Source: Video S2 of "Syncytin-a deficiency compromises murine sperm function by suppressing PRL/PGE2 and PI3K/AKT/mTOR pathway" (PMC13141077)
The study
Syncytin-a is a mouse envelope gene derived from an endogenous retrovirus, related to human syncytin-1. The authors made mice with a conditional knockout of syna (syna CKO) using a prostate-epithelium Cre driver (pbsn-cre, syna f/f), and compared the males with wild-type males to ask what the gene does in male reproduction.

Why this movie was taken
It is one of a pair recording live sperm, wild-type (Video S1) and syna CKO (Video S2). File order suggests this is the syna CKO one; the frames carry no label to confirm it. Sperm were released from cut caudal epididymis into PBS at 37°C for 20 minutes and put on slides. Single panel; no stain or fluorescent marker is described for the motility videos. The paper describes a mouse sperm as having a head (normally curved and sickle-shaped), neck, midpiece, principal piece and end piece. The file has 11 frames; frame interval, duration and scale are not given.

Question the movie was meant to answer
How do sperm from these males move, in amount and direction, and how does this compare with wild-type sperm?

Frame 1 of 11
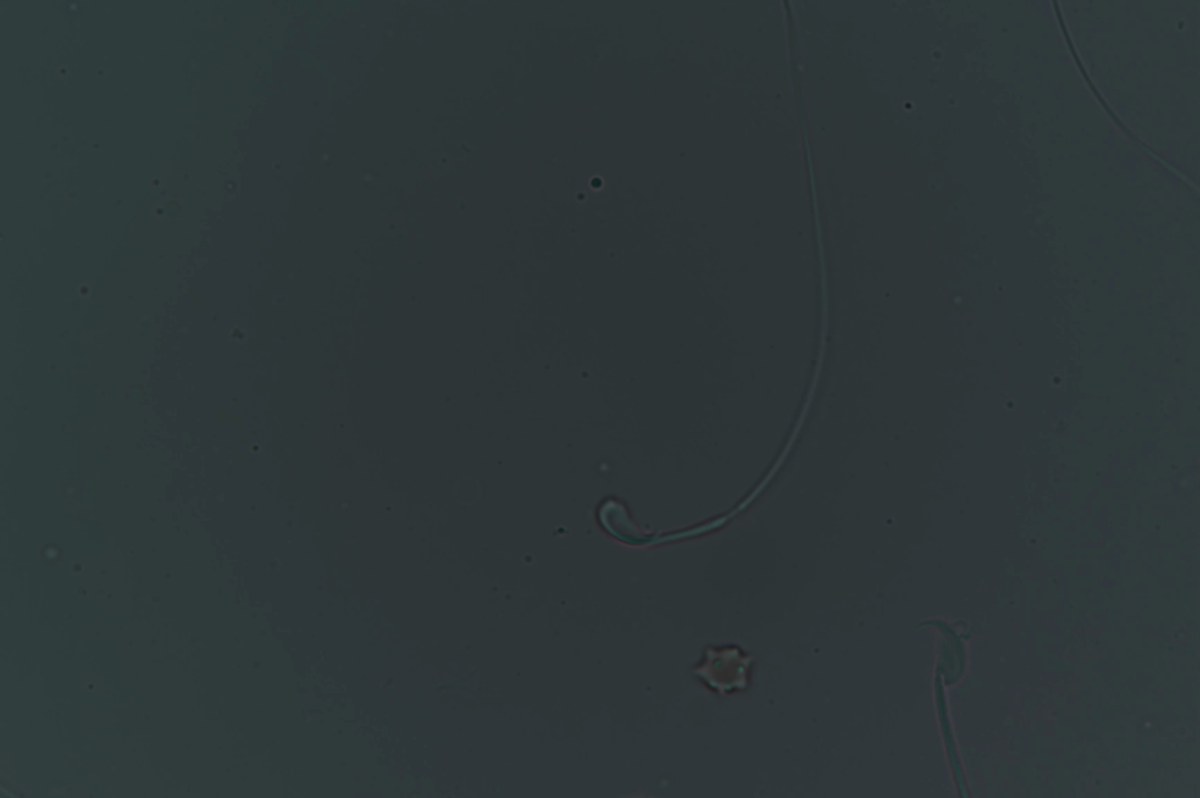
These are mature mouse sperm from the cauda epididymis, cells whose one mechanical task is to drive a compact nucleus forward with a flagellum. Dynein motors slide the axoneme's microtubules against each other, and alternating activity on opposite sides sends bends from the neck toward the tip. Mitochondria wrapped around the midpiece supply ATP, as does glycolysis along the principal piece. Plain PBS provides no bicarbonate, calcium or glucose, so I would expect basal beating rather than capacitated, hyperactivated swimming.

The experiment asks whether loss of syna alters how much, and in what direction, sperm move. If this is the knockout, the deletion was aimed at prostate epithelium, yet cauda sperm have not normally met prostatic fluid, so a defect would need an indirect route or Cre activity elsewhere.

The central sperm holds one broad, shallow bend through midpiece and principal piece. Its head looks blunt and club-like, whereas the neighbour, cut off by the field edge, shows a clear hook; a rolled head seen at another angle could also look blunt. A third flagellum enters nearby. The spiky cell is probably a crenated red blood cell, a useful non-motile reference for drift. One frame cannot show whether that bend is travelling or frozen.

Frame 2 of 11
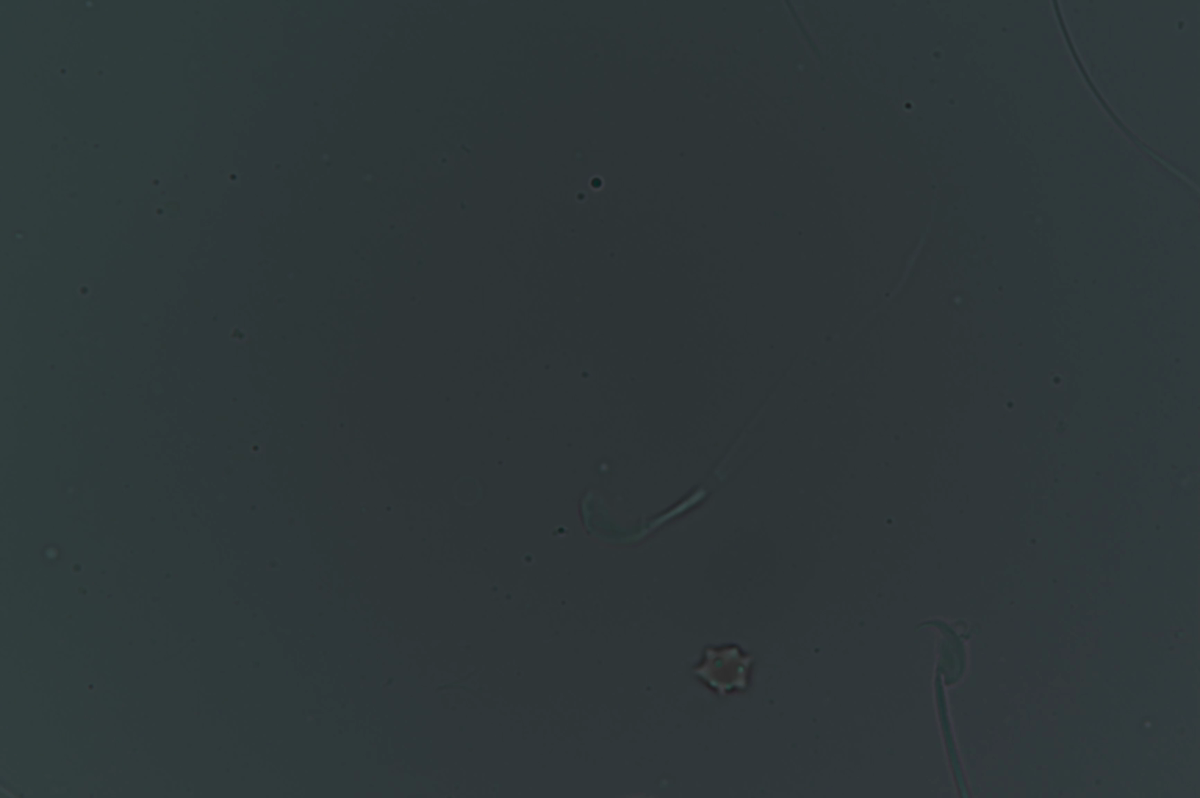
The central sperm is actively beating, which settles the question left open in frame 1: its bend was not frozen. The front of the principal piece has swung outward and become nearly straight, and the midpiece has tilted with it by about 15 degrees. The curvature has gathered farther out: the tail's far part reappears near the field edge leaning back inward, so a roughly right-angle bend must lie about seven or eight head lengths behind the neck. The arc of frame 1 has probably travelled tipward as dynein-driven sliding moved along the axoneme. Much of the tail is faint and doubled, so it was probably sweeping during the exposure.

The head has changed from a thick, blunt club to a fainter, broader crescent, supporting a roll about the long axis rather than a fixed head deformity. Rolling fits a beat with an out-of-plane component. The head has moved only slightly forward, little compared with the tail's sweep, so net progress cannot yet be judged.

The hooked neighbour, third flagellum and probable red cell have not moved, ruling out drift. Those two sperm may be immotile or stuck to the glass.

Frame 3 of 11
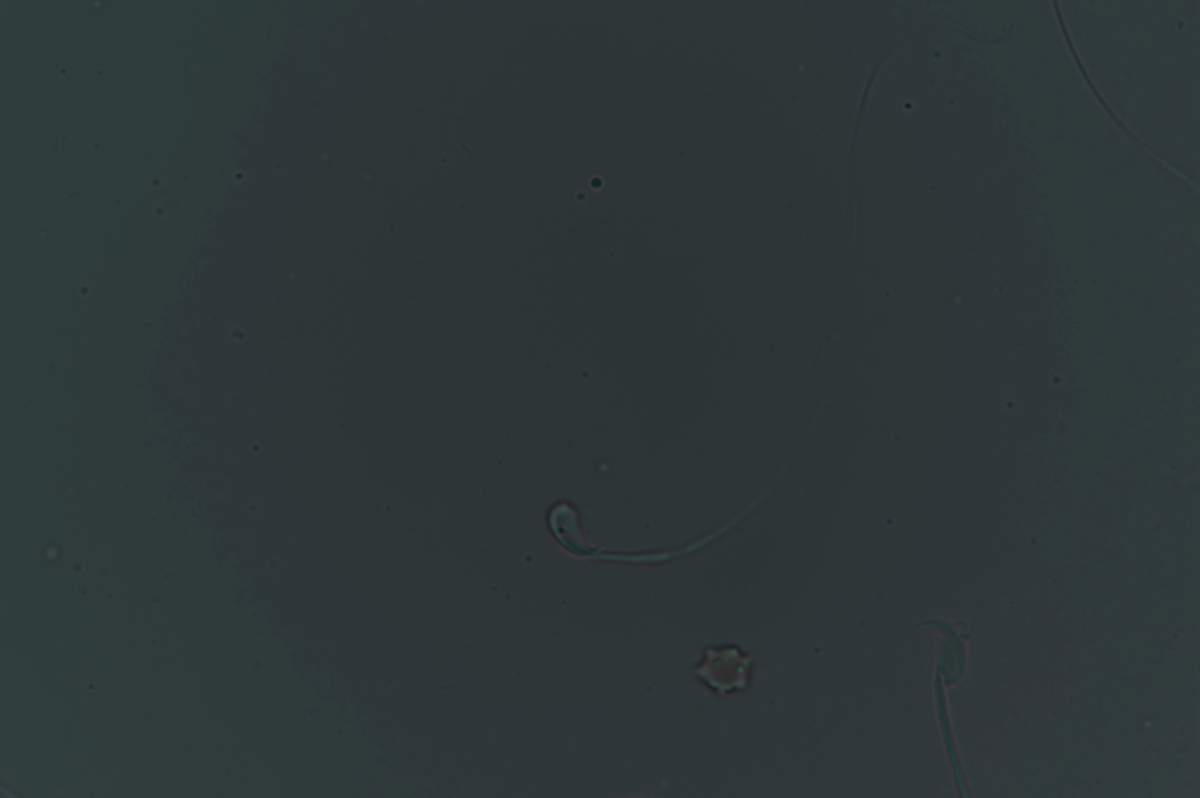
The central sperm is now making headway: its head and neck have advanced by nearly a head length, head first, and the head now overlies a speck that lay just ahead of it. The neighbouring cells stay put, so flow is not carrying it. The front of the flagellum, straight in the previous frame, has rounded again, probably as dynein sliding re-engages on one side of the axoneme. The midpiece has turned with it, redirecting the thrust.

The distal tail bends the opposite way. Beyond mid-length it curves outward, and its last part, reappearing after a short gap, makes the whole flagellum an S rather than a C. The reverse bend turns through nearly a right angle, much like the front one. So this cell can bend to both sides, as a travelling wave requires, although the front half has so far curved mainly one way.

The head is again a thick, sharply outlined club, as in frame 1. This return strengthens the case for rolling, or at least rocking, about the long axis rather than a fixed head defect. The hooked neighbour's head and the third flagellum remain in place.

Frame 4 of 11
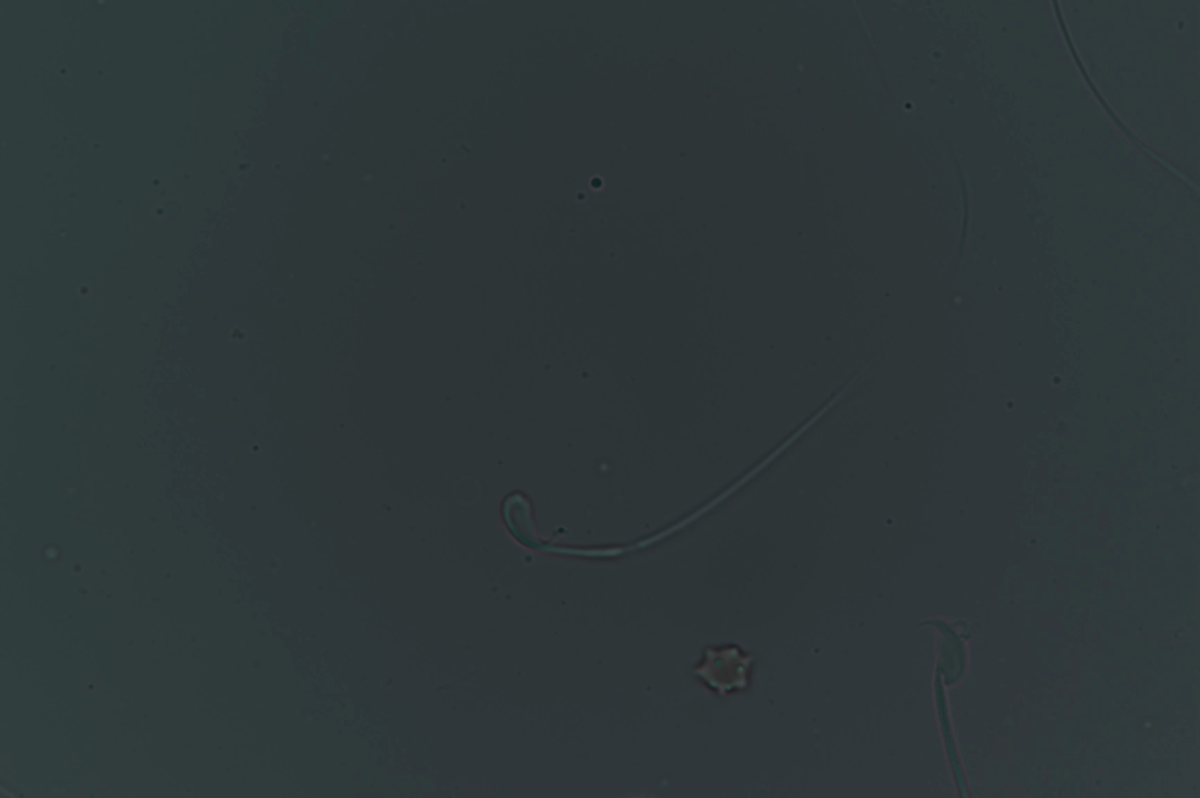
The central sperm keeps swimming under its own power. Its head and neck have advanced by about three-quarters of a head length along the midpiece's line, leaving behind the stationary speck that the head overlay before. Over these two intervals the beat therefore gives net progress rather than wobbling in place.

The beat has reversed in the distal tail. In the previous frame this part curved outward; now it has swung outward by nearly two head lengths at its crest and its far end leans back inward, giving an arc about nine to ten head lengths behind the neck. The front of the principal piece has straightened at the same time. This fits a bend that has travelled tipward as dynein sliding switched on along successive stretches of axoneme, probably replacing the reverse bend, which has run off the tip. The midpiece barely changes shape, as expected of its stiff mitochondrial sheath and thick outer dense fibres.

The head stays club-shaped but slimmer, compatible with slight rocking. The hooked neighbour's head and third flagellum remain still.

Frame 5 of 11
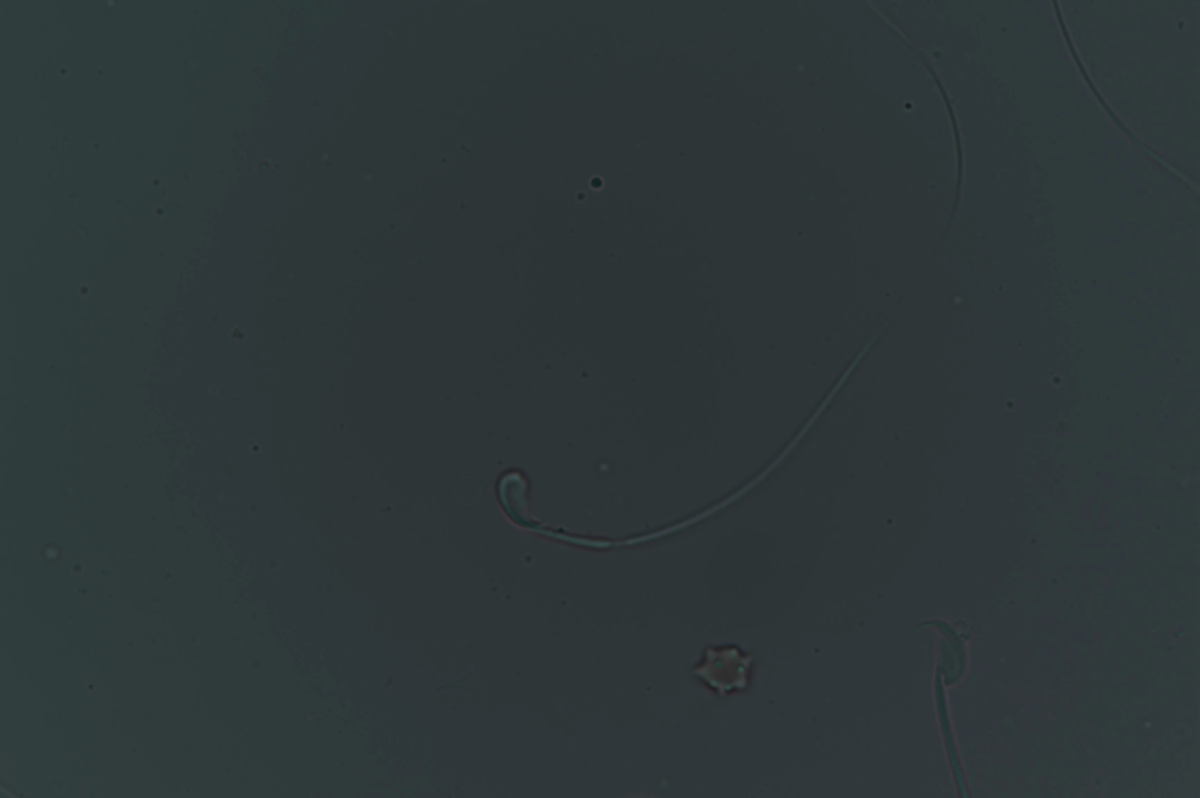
The central sperm spends this interval steering more than advancing. Its midpiece swings by roughly ten degrees as a nearly rigid rod, with its far end moving least, carrying the neck and head toward the inside of the flagellar curve; the midpiece now crosses the stationary speck it passed beside before. The neck shifts about a third of a head length, mostly sideways, as expected when the head recoils against a beating tail.

The front of the principal piece, almost straight in frame 4, has rounded into a fresh bend, probably as dynein sliding re-engages on one side of the axoneme. Farther out, the distal arc has come into clearer focus and its crest lies about one head length nearer the tip. A faint but continuous stretch of tail joins the two, so the arc belongs to this cell and supports tipward bend travel. Both bends curve the same way, with no clear reverse bend between them, so a turning bias remains possible. The hooked neighbour and third flagellum stay still.

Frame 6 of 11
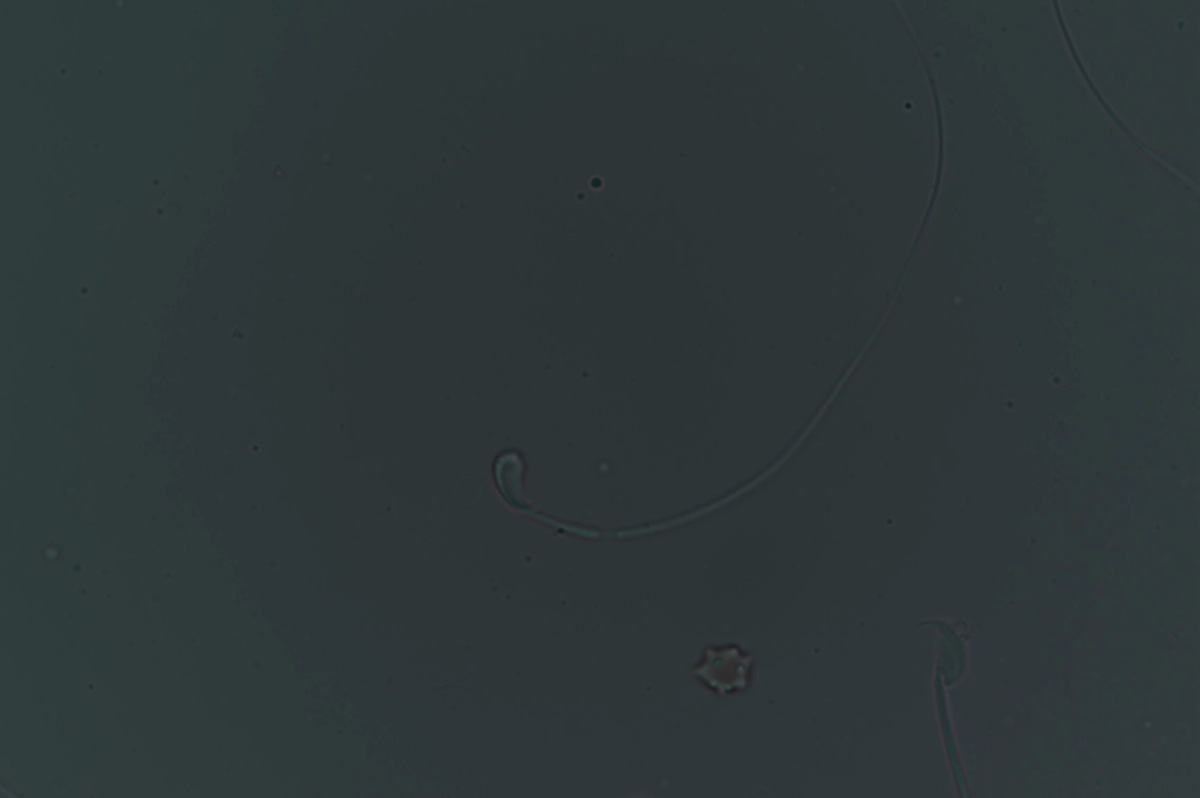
The central sperm is still steering more than progressing: its beat mainly pulls the front of the cell sideways, toward the inside of the flagellar curve. Head, neck and midpiece shift together by roughly a quarter to a third of a head length, and the midpiece sweeps across the stationary speck. The middle principal piece hardly moves, acting as a pivot.

The faint stretch of tail between front bend and distal arc is now clear, confirming that both belong to one flagellum. The distal arc has flattened and its crest lies slightly nearer the tip, compatible with a bend travelling outward as it relaxes. The traceable flagellum curves to one side throughout, strengthening the turning bias, although sparse sampling could still miss the reverse stroke.

The short gap behind the thicker front segment has kept the same place on the cell since frame 1, about 1.3–1.4 head lengths behind the neck. A mouse midpiece usually spans about 2.5 head lengths, so the gap probably lies within the midpiece, as a local thinning or a fixed kink rather than a passing loss of focus. Both sides remain aligned, arguing against a break. The hooked neighbour and third flagellum stay still.

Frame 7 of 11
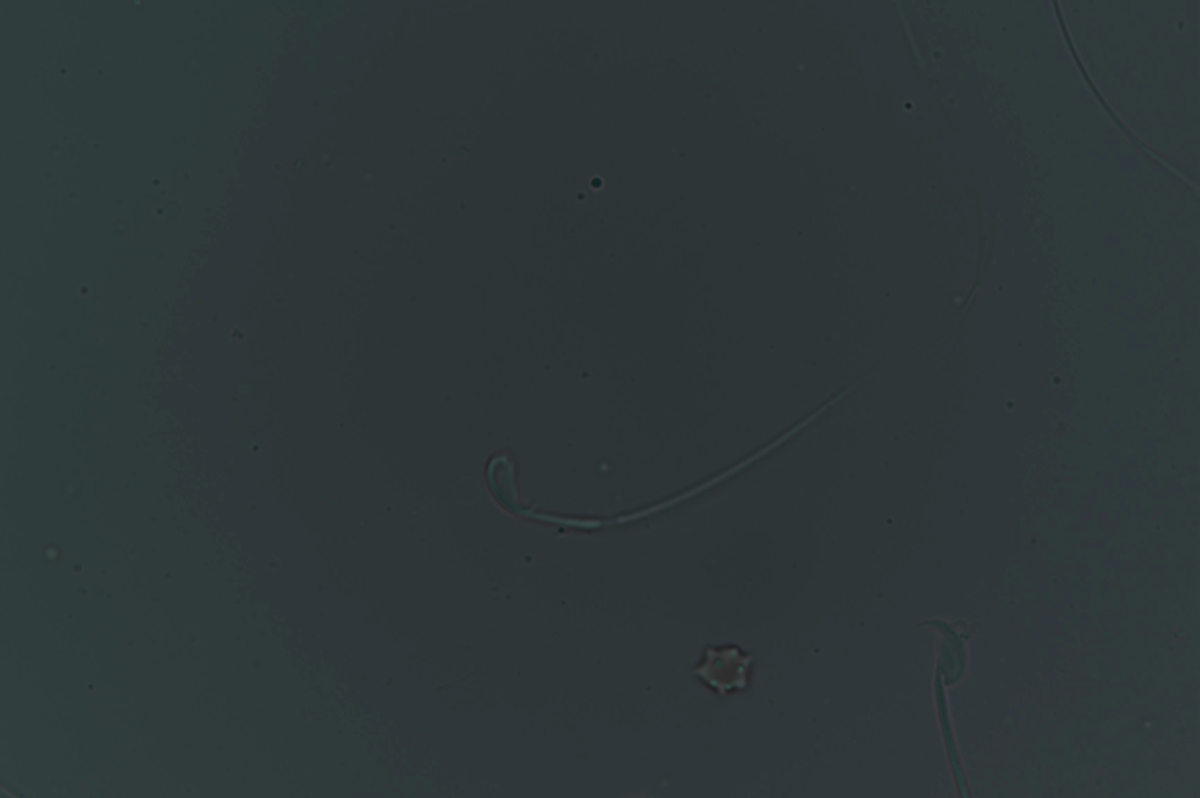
The central sperm has started another phase of its beat: the front half of the flagellum swings inward and straightens, and the strongest curve now lies about nine head lengths behind the neck. That is nearer the head than the arc of frame 6, so the old arc has not simply moved on. More probably the front bend travelled tipward to this place, as dynein-driven sliding passed along the axoneme, while the old arc ran toward the tip. The crest is displaced outward by nearly a head length, and beyond it the tail runs back inward. The curve is faint and doubled, so it was probably moving quickly during the exposure.

The front recoils: the segment behind the neck rotates by about ten degrees so that its rear shifts inward, clearing the stationary speck, while the neck edges slightly outward. That reverses frame 5's pivot, so some of the apparent turning is probably back-and-forth yaw. The head gains almost no ground. The hooked neighbour and third flagellum remain still.

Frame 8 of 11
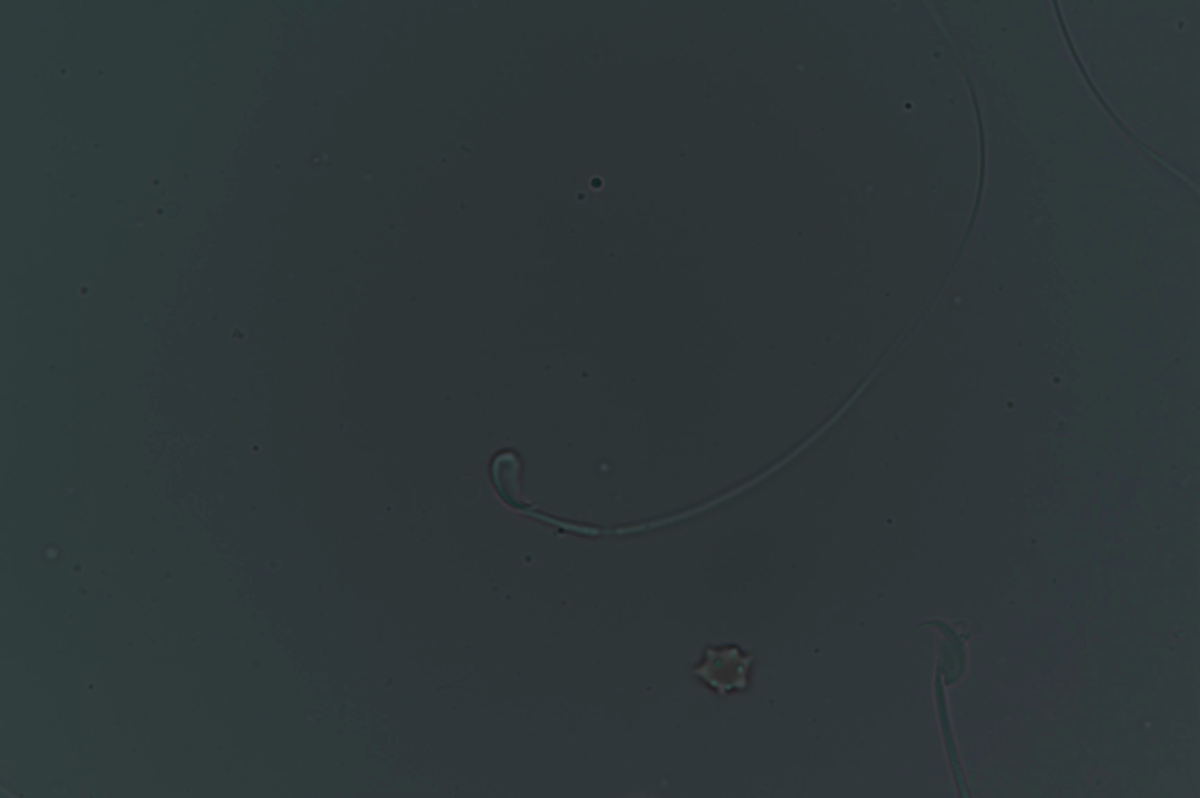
The central sperm has recocked its tail: the front half, nearly straight a moment ago, swings outward by about a third to half a head length into a fresh bend, probably as dynein on one side of the axoneme re-engages. Farther out, the older arc's crest moves one to two head lengths tipward, supporting bend travel. The whole traceable flagellum now forms one long C, about thirteen head lengths to the field edge, close to a full mouse tail.

The front yaws back, its rear outward and neck inward, so the midpiece again crosses the stationary speck. The head gains no ground, so recent beating mostly rocks the cell. Curvature faces one side throughout, strengthening the turning bias.

The faint stretch between front and arc separates a bright front from a dark distal tail, so it probably marks where this transparent tail crosses the focal plane, as a beat with some depth would produce. The hooked neighbour and third flagellum remain still.

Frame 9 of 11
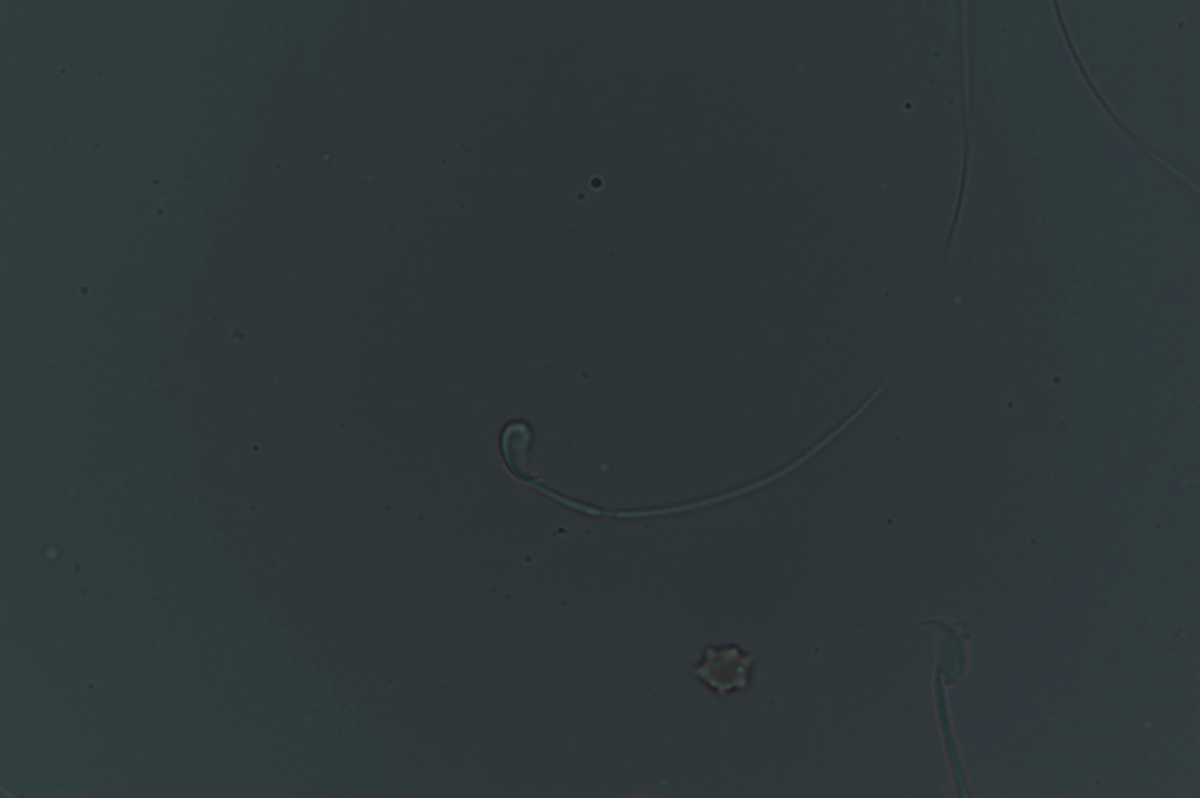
The central sperm is unwinding its distal tail while its front is carried sideways again, toward the inside of the flagellar curve. Head and neck shift by nearly half a head length, mostly across the midpiece's line, and the midpiece now clears the stationary speck. Head and midpiece rotate together by a few degrees, so the neck is transmitting the flagellum's recoil rather than flexing noticeably.

Farther back, the tail pivots at mid-length. The distal arc flattens and its outermost visible part swings outward by about half a head length, probably because the bend has relaxed or moved on toward the tip as dynein sliding there subsides.

The traceable flagellum still curves only one way, now as a more open C. Inward shifts therefore recur without a visible reverse bend, favouring turning over forward swimming, although sparse sampling may hide the opposite stroke. The hooked neighbour and third flagellum remain still.

